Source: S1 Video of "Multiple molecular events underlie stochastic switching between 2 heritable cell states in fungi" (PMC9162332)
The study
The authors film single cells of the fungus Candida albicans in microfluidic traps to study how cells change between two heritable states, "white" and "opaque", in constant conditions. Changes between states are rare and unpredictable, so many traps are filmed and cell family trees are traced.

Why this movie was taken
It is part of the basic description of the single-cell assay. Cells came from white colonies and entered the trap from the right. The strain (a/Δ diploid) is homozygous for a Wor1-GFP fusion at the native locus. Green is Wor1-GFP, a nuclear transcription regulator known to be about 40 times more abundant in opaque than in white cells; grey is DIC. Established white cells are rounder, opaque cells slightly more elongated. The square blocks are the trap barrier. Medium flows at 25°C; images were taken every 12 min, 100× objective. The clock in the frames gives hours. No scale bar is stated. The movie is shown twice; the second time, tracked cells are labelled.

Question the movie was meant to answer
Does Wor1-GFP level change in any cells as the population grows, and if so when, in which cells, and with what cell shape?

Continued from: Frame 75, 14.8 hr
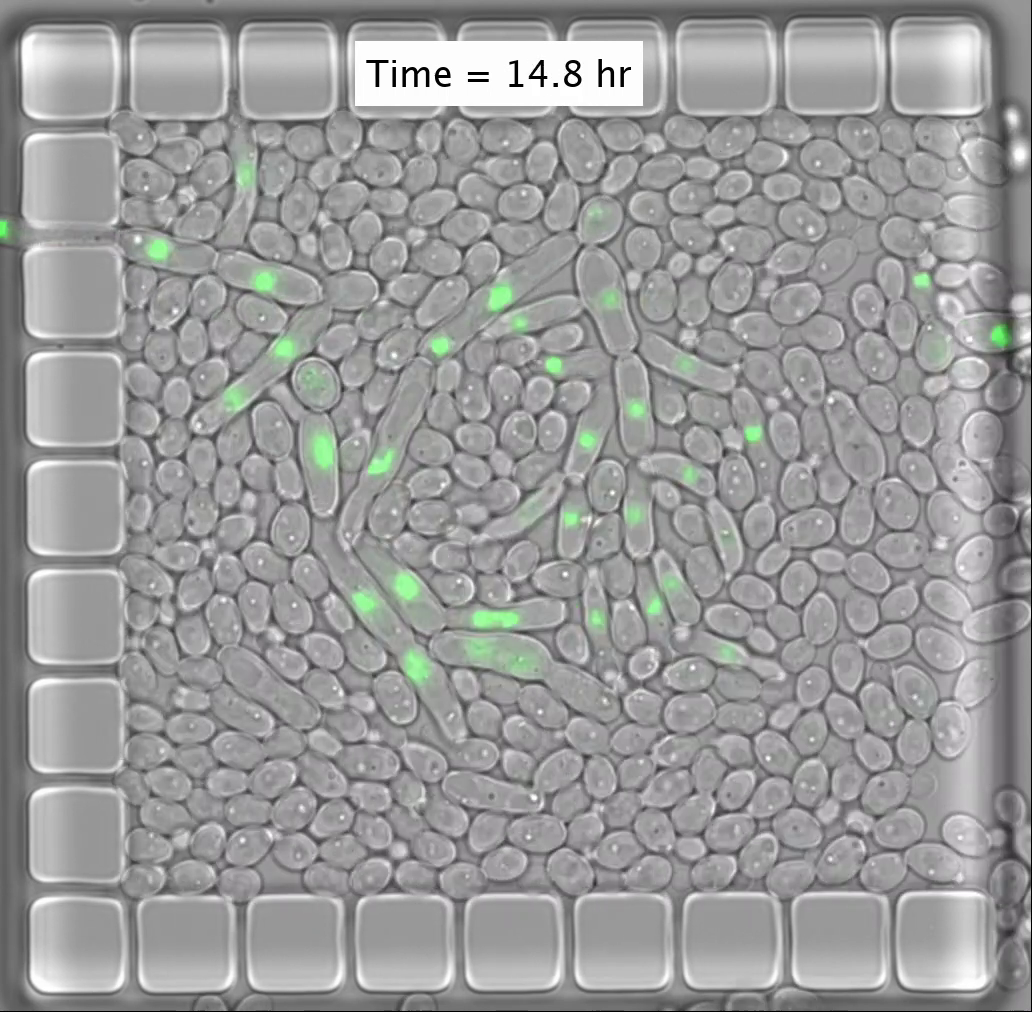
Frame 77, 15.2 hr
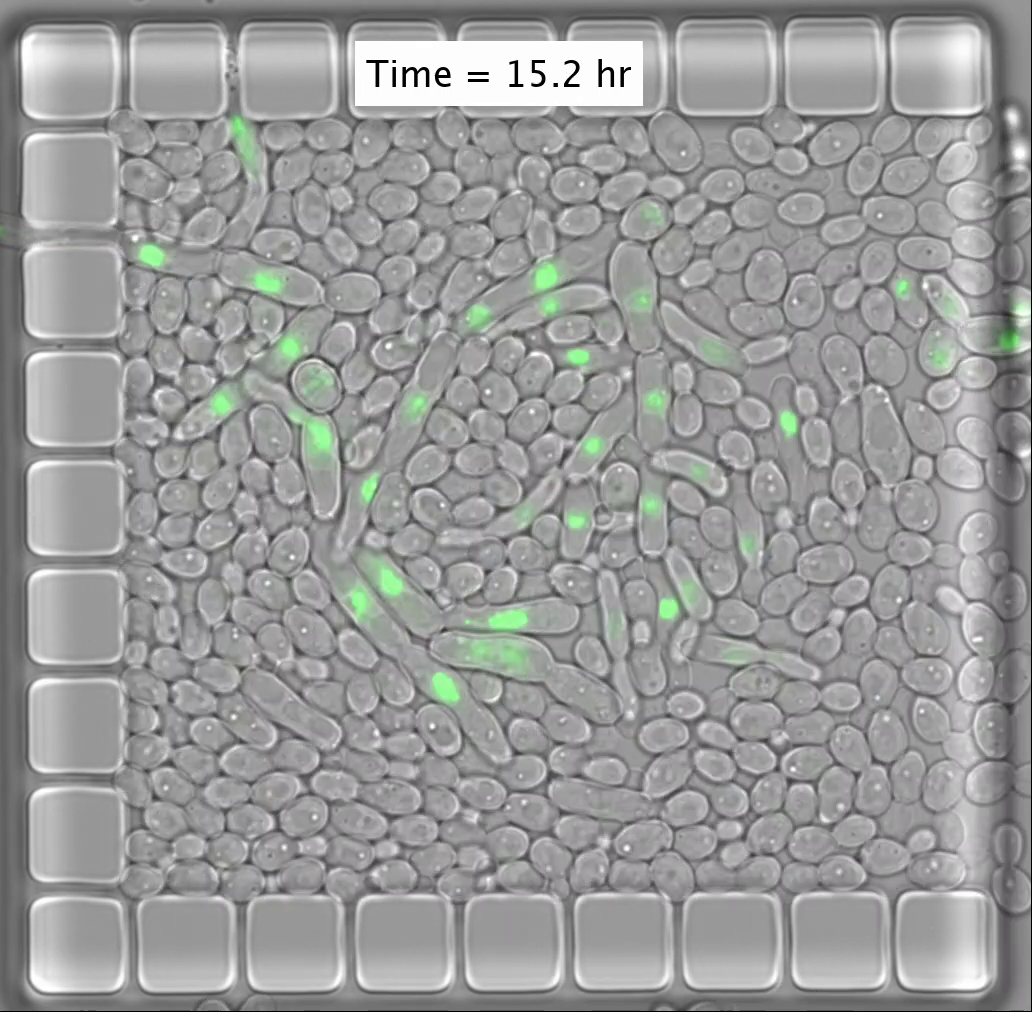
The lower cell of the slender bud completes another division, passing Wor1 toward its growing tip. Its Wor1-GFP stays one compact body at 15.0 hr, then becomes two by 15.2 hr, one far back in the cell body and one in the narrow tip. The advance I noted at 14.8 hr was thus probably the nucleus moving into place first.

Several upper-family buds may be starting the next round: a compact nucleus turns to faint haze in one lower bud by 15.0 hr, and another cell dims as a new bud lengthens at its end. In the lower chain, the oldest cell has a new outgrowth, with signal reaching toward its neck.

The chain's end cell has stayed hazy since 14.8 hr, longer than most dimming here, so ordinary mitosis is less convincing; a prolonged mitosis or damaged nucleus could explain it.

At the entrance, the long cell's spot persists and patchy signal brightens in its oval mother. Both are traced to the founder, so a switch there is now likely, while the other lit cells beside them could still be arrivals. Most ovals stay white.

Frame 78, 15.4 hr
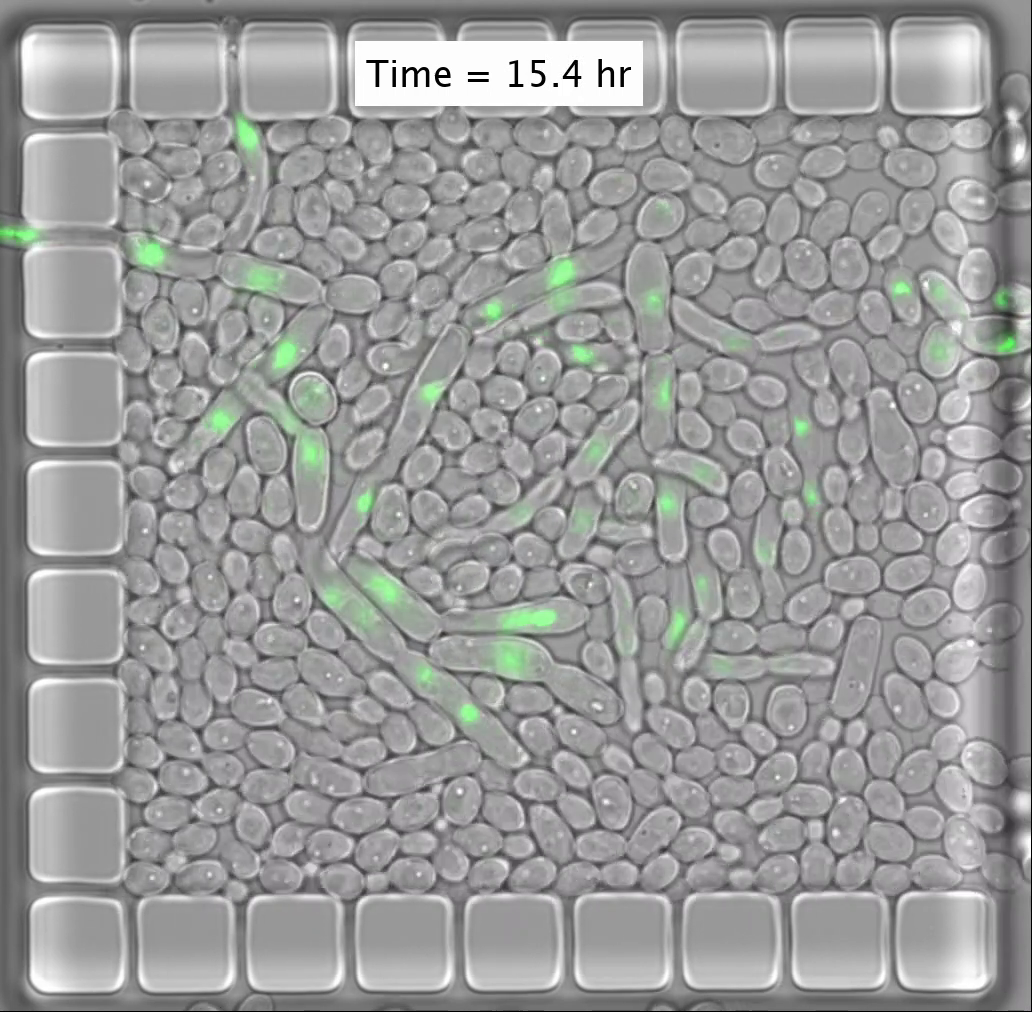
Another mitotic wave spreads through the switched families, partitioning existing Wor1 between new nuclei. In the lower chain, the side bud's bright Wor1-GFP body becomes two separated ones while the cell behind it turns to haze with two dim patches, so mother and daughter again seem to divide close together. In the upper family, an outlying bud's compact nucleus becomes two well-separated bodies. Another cell dims to haze, probably entering mitosis, and a third cell's nucleus stretches lengthwise.

The chain's end cell gathers its long-lasting haze into one broad mass, with its attached neighbour still dark. That weakens permanent nuclear damage as an explanation, but shows no completed division. Beside it, a nucleus lengthens and advances toward the cell's free end, possibly early anaphase.

Beyond the barrier, the gap cell's outer nucleus brightens, through reimport or better focus. The slender bud's latest two nuclei stay apart, supporting that division. At the entrance, the traced oval and its long daughter both stay lit, while the two lit ovals beside them have no traced parent. Most ovals remain white.

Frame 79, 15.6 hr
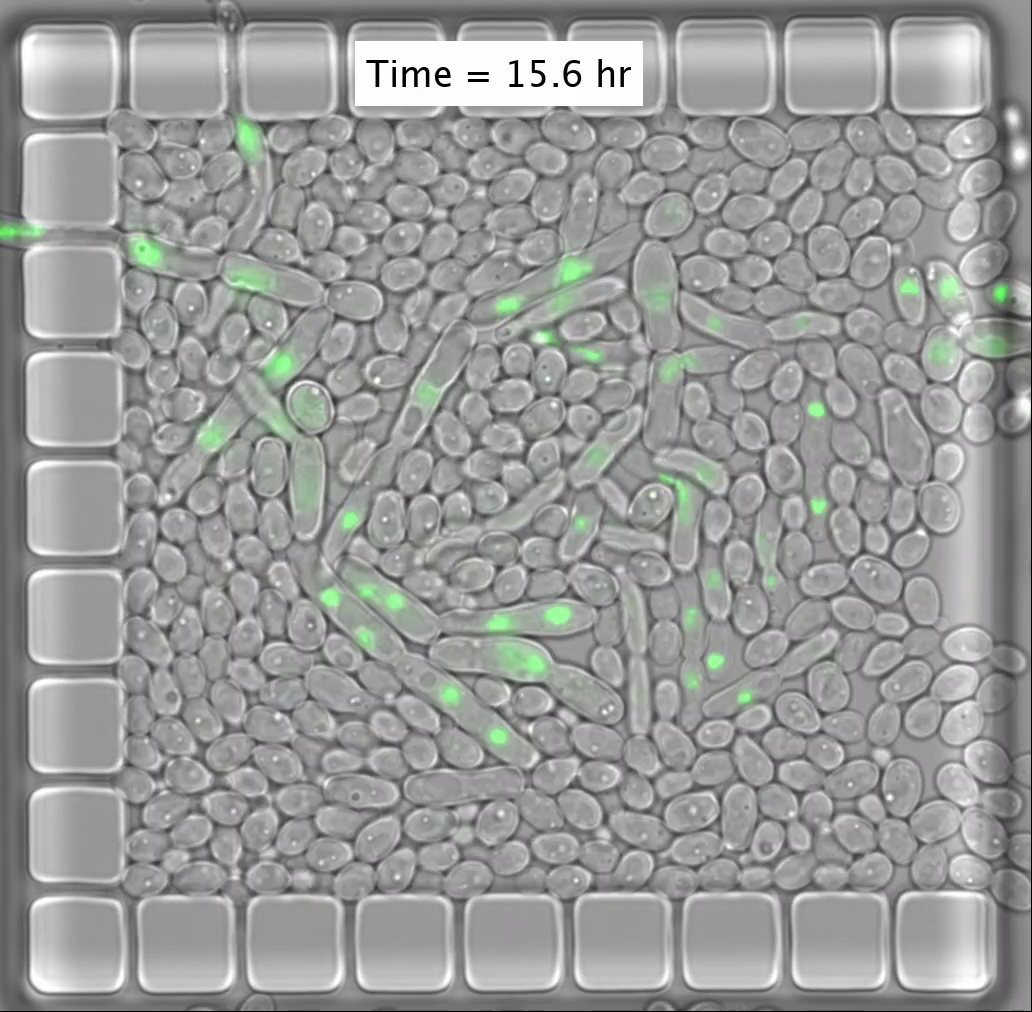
The switched families complete several of the mitoses begun at 15.4 hr. In the lower chain, the nucleus that was lengthening toward its cell's free end has become two separate Wor1-GFP bodies, which supports early anaphase. Behind the side bud, the two dim patches sharpen into bright, compact nuclei, as reimport after mitosis predicts, while the bud's own pair stays apart. A broad mass in the neighbouring older cell also splits in two, though a lobed nucleus is still possible.

In the upper family, the lengthwise-stretched nucleus now reaches through a neck into a side bud, and a cell below threads its nucleus through another. The outlying bud's two nuclei move farther apart, and haze in a long cell resolves into a faint body there and another in its attached partner.

The chain's end cell shifts its mass toward its dark neighbour, perhaps approaching division, but nothing has crossed. Near the barrier, another cell turns hazy, possibly entering mitosis. Most ovals remain white.

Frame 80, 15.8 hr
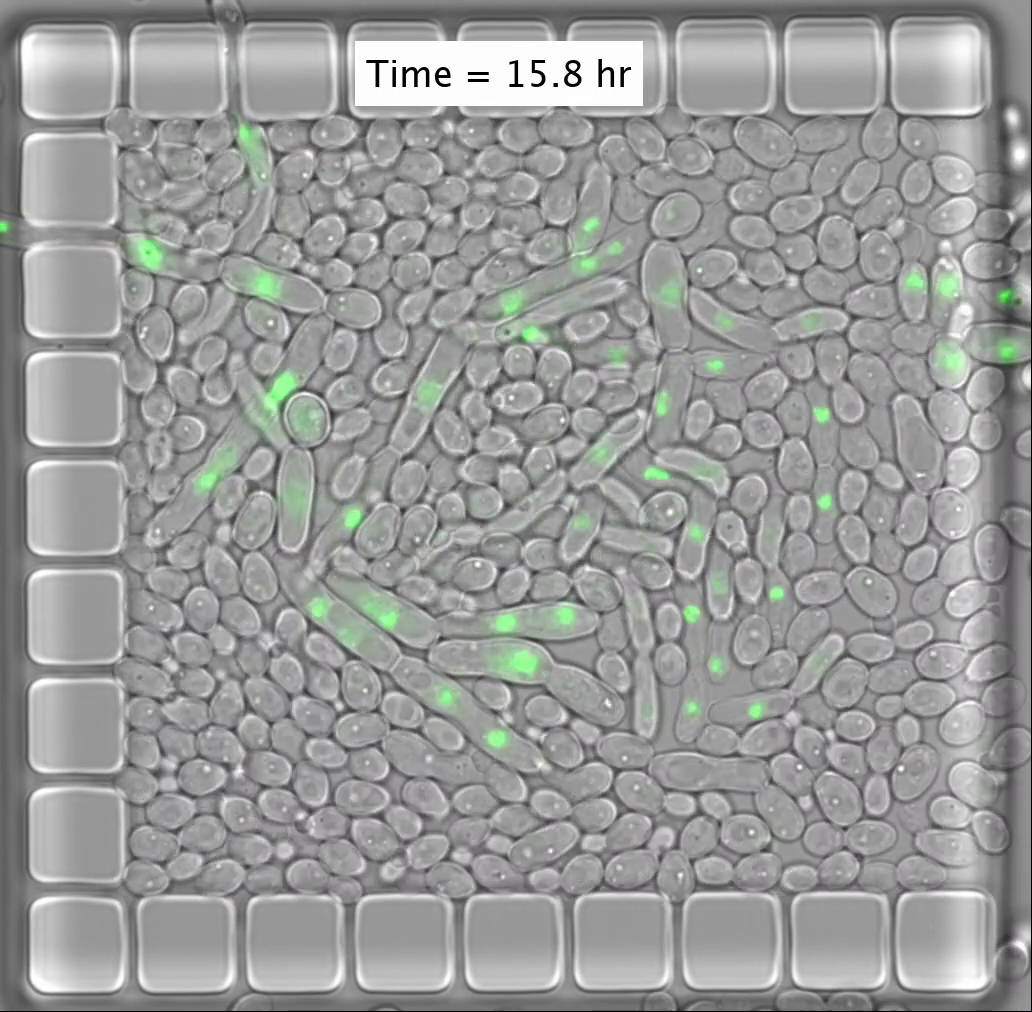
The upper family completes two divisions that were caught mid-passage at 15.6 hr. The nucleus threaded into the side bud has become separate compact Wor1-GFP bodies in mother and bud. The cell below likewise now has one in its body and a bright one across its neck. In the long cell at that family's upper edge, one broad body gives way to several smaller ones, including one in an adjoining cell, as nuclear division would produce. A lower bud's faint streak also becomes a compact body at its far end.

In the lower chain, the older cell's two bodies merge into one long mass, so the split I reported is better read as a lobed nucleus. The end cell's broad mass compacts and brightens, but its neighbour stays dark. Behind the side bud, one nucleus turns hazy, through dispersal or focus.

By the barrier, the pair's inner cell regains a compact nucleus, consistent with reimport, while the upper gap cell's nucleus stretches. Most ovals remain white.

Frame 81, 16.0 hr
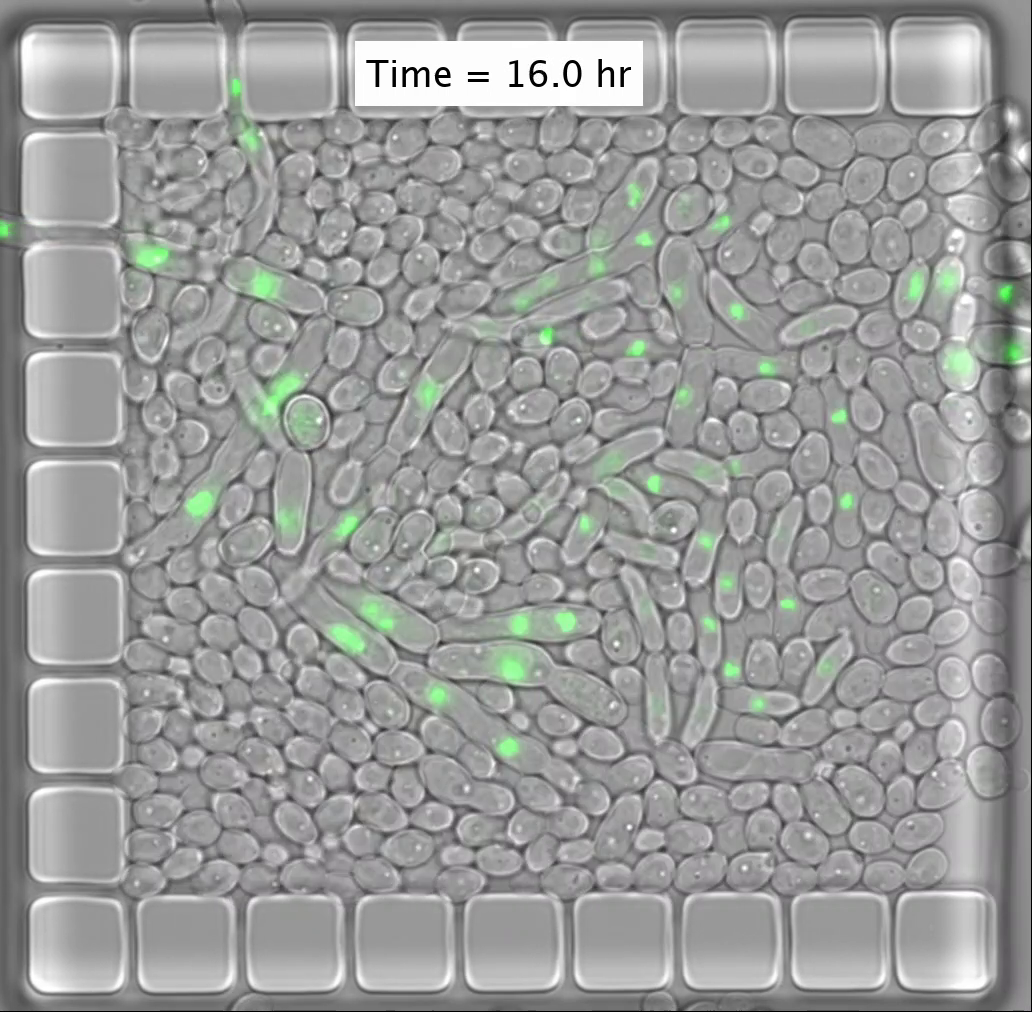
The switched families finish several divisions and position nuclei for the next ones. In the upper gap cell, the nucleus that stretched at 15.8 hr has divided: one compact Wor1-GFP body sits in the gap, the other back in the cell. In the upper family, the curved cell's signal now includes a faint body across a neck, so another bud probably receives Wor1. A long cell's broad haze shrinks to a compact body as a bright one appears in a small cell by its tip, possibly its bud. Other hazy nuclei condense, consistent with reimport, while a lower bud's compact body turns to haze, perhaps entering mitosis.

In the lower chain, the older cell's mass becomes two-lobed again, favouring a lobed nucleus. Behind the side bud, the pair that sharpened at 15.6 hr merges into one long mass, so it too may be a single lobed nucleus. The end cell's nucleus draws back from its dark neighbour, weakening my approaching-division reading.

At the entrance, the traced oval, its long daughter and the lit cells beside them remain bright, so Wor1 is holding in that branch as well. Growth pushes the crowd toward the entrance; most ovals remain white.

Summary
*C. albicans* white cells keep Wor1 low. From other work, positive feedback on the *WOR1* promoter is needed for the opaque state (PMC5786334). Here an unlit budding founder grew from one cell at 0 hr to about 40 by 7.8 hr, while flow brought in other unlit families. Two ovals of the founder's family gave brief, faint Wor1-GFP pulses, one at 6.2–6.6 hr and one near 9.0 hr, as each made new buds. Signal then rose and held among their descendants: clear faint signal from 9.4 hr and compact nuclei from 10.2 hr in two elongated cells, an aunt and her niece, then cells at the barrier from 11.0 hr and a branch near the entrance from about 13.0 hr. It persisted through repeated divisions to 16.0 hr, with about 50 lit nuclear bodies, so synthesis outpaced dilution, as feedback predicts. Switched cells kept growing, sometimes through barrier gaps. Their Wor1-GFP often dimmed around nuclear division and recondensed afterward. Under the same medium most cells stayed white, which fits a rare switch inside one family.

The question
Yes, in a minority of cells. Wor1-GFP rises faintly from 9.4 hr, convincingly at 10.2–11.8 hr, and in many descendants by 16.0 hr. The labelled pedigree traces every early switch to two cells budded at the same time, about 1.6 hr: the founder's second daughter and her first granddaughter. The founder herself stays dark. The lasting early signal is in cells longer than ordinary opaque cells. Two rounder mothers also lit, but lost most or all of their signal as an elongated bud gained it. Shape is an imperfect guide, since another long daughter in the family stays dark with her long bud. Signal below the display cut-off is invisible, so true onset could be earlier. The movie does not settle the origin of some late lit cells at the entrance, or whether lit cells stay opaque after 16.0 hr.

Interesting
1. Elongation precedes sustained Wor1-GFP (7.8–10.2 hr), and some long cells never light. A second movie of the study also has a long unlit cell beside lit kin. They may be attempting the switch, or simply delayed in division. The order is fairly sure, the cause is not. Test: track length with a brighter Wor1 reporter, and ask whether *wor1* deletion removes these cells.

2. Separate branches of one family switch within hours, and the two cells at their roots each pulsed weakly first. The founder may have passed on a predisposition several divisions before the switch. Kinship and timing are firm here; the cause is a guess from one family, and the pulses are faint. Test: trace many pedigrees, and ask whether weak pulses predict switching in descendants better than in unrelated neighbours.

3. Nuclear Wor1-GFP often turns to haze around division, then recondenses, frequently in the bud before the mother (12.6–14.8 hr). Two white-shaped mothers never regain strong signal, as if the nucleus had gone wholly into the bud. Mitotic release, uneven reimport or misplaced nuclei could bias inheritance of the state. Dimming is likely, but focus and lobed nuclei confuse single cases. Test: add histone-mCherry and a neutral nuclear reporter, and take z-stacks every minute.

